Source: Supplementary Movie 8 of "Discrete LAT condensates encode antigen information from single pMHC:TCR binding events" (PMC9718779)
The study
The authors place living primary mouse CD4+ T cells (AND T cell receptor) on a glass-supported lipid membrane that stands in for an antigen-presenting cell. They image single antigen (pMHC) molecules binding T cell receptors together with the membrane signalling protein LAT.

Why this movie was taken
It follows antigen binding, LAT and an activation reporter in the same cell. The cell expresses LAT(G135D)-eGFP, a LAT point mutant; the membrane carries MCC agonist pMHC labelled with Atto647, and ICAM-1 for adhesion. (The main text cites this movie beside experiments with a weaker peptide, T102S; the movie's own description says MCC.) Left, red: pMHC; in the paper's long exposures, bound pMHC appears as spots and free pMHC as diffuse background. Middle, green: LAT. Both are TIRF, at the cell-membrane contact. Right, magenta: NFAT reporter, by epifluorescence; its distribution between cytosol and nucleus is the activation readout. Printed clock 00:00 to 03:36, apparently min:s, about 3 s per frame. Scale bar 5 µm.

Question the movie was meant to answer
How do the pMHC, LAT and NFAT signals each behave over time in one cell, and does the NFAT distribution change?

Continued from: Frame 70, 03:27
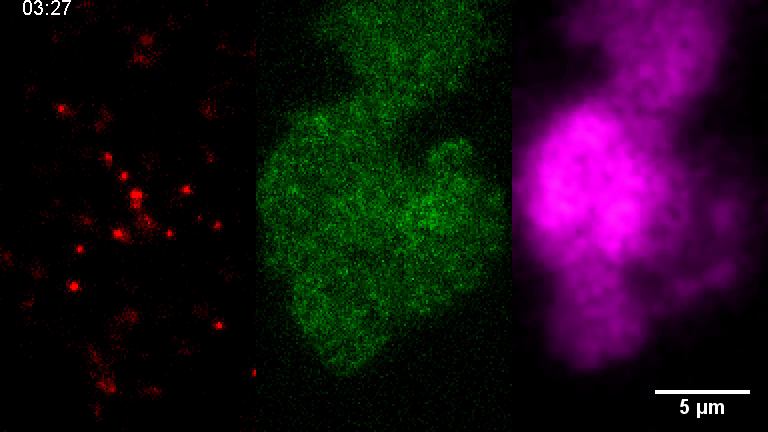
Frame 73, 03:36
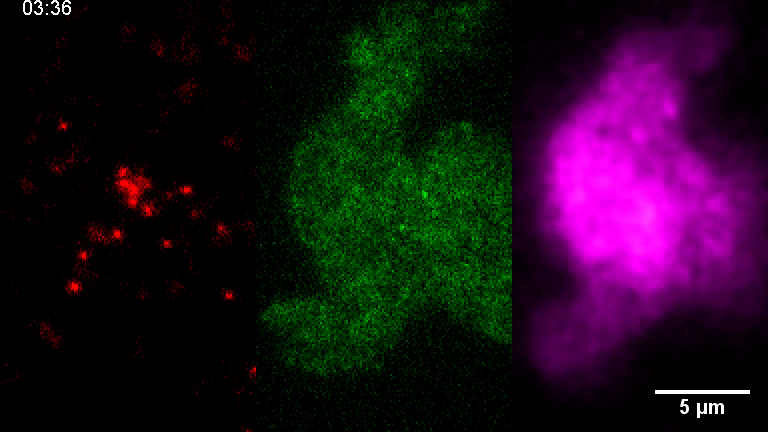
The T cell ends the movie probably activated, with antigen gathered beneath it and still crawling. NFAT's rounded mass is clearest at 03:30, bordered by dimmer cytoplasm, and then blurs as the upper arm shortens and cytoplasm thickens on the right. It remains much brighter than the lower lobe, the reverse of the opening distribution. This supports import, although without a nuclear marker, cell thickness still prevents proof.

The central ligands move from a string into a tight group by 03:36, with the uppermost drawn inward by about 1 µm. Actin drag on bound receptors is a likely cause, since the left contact edge withdraws at the same time, while several other spots barely move. LAT's broad enrichment on the right weakens, and no bounded assembly matches the ligand group. The two sharp LAT grains at 03:36 lie about 1 µm from compact pMHC.

Overall, compact pMHC accumulates beneath the cell, from about four spots per frame to about ten, although the two most motionless ones had been exposed at the contact edge without moving and may not be receptor-bound. LAT gathers intermittently, and NFAT changes slowly, perhaps by integrating many brief signals.

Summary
A T cell reads antigen one molecule at a time. From other work, receptor-bound ligand recruits ZAP-70, which phosphorylates LAT; LAT assemblies drive calcium release, and calcineurin then sends NFAT into the nucleus. Here the cell starts attached but unactivated, with NFAT massed beside a dark nucleus (00:00). Isolated ligands linger from 00:12, and from 00:30–00:33 two are held for minutes. The nuclear area brightens by about 70% between 00:12 and 00:54 while NFAT still rims it. LAT gathers beside the left ligand from 01:18 to about 01:42. The cell rounds and spreads until about 01:39, when the nuclear shadow is already gone, and then its contact shrinks by a third by 02:03. About ten compact pMHC spots lie under it from 02:00 onward, and a bright LAT grain sits beside ligands from 02:33 to 02:45 before weakening. From 03:18 NFAT forms a rounded mass about 7 µm wide, more than twice as bright as the surrounding lobes. Throughout, the cell keeps extending and withdrawing protrusions, and by 03:36 its central ligands gather into a tight group.

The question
The movie answers partly. Compact pMHC beneath the cell rises from about four spots per frame (00:00) to about ten (02:00–03:36), well above the density outside. Not all need be receptor-bound: two of the longest-held, on the right and lower left, stay put even when the contact edge withdraws to or past them (02:36, 02:57–03:12), whereas the left one creeps inward with the cell for about 3 min. LAT stays mostly diffuse, with intermittent grains, some near ligand (01:18, 02:42) and others not (00:42). Early on, LAT near ligands is no commoner than chance, and later only modestly so. The NFAT distribution does change, from a dark nucleus (00:00) through a dim one (00:54) to no shadow (from about 01:33) to a bright rounded mass (03:18–03:36). Import is the likely reading, but without a nuclear marker thick cytoplasm could contribute. Blur at 01:15, 01:45 and 01:54 limits spot tracking. One cell cannot show causation or what G135D changes.

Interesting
First, a LAT assembly weakens while ligands remain nearby (02:45–02:51), as an assembly of wild-type LAT also does in another movie of this study. Receptors may signal in bursts, with phosphatases or adaptor loss ending each one. Confidence is moderate: the weakening is visible, but exact pairing is not. Imaging Grb2 or phospho-LAT sensors alongside single pMHC, in G135D and wild-type cells, would test it.

Second, the cell keeps crawling after NFAT probably enters the nucleus (03:18–03:36), although calcium rises often stop T cells. Calcium may be brief or modest, or the ligand too sparse for arrest. Continued movement is certain; its relation to activation is not. A calcium indicator, a nuclear marker and varied ligand density would separate these.

Third, some ligands draw together centrally by 03:36, without a matching LAT cluster, while others barely move. Actin flow may drag bound receptors into an early microcluster that has separated from LAT, and the motionless spots may be ligand stuck to the support; movement with the cell may therefore be the better sign of binding. Confidence is low to moderate, because retraction could merely sweep ligands inward. Labelled TCR and actin, with actin or myosin inhibition, and a cell-free record of the same bilayer would test it.

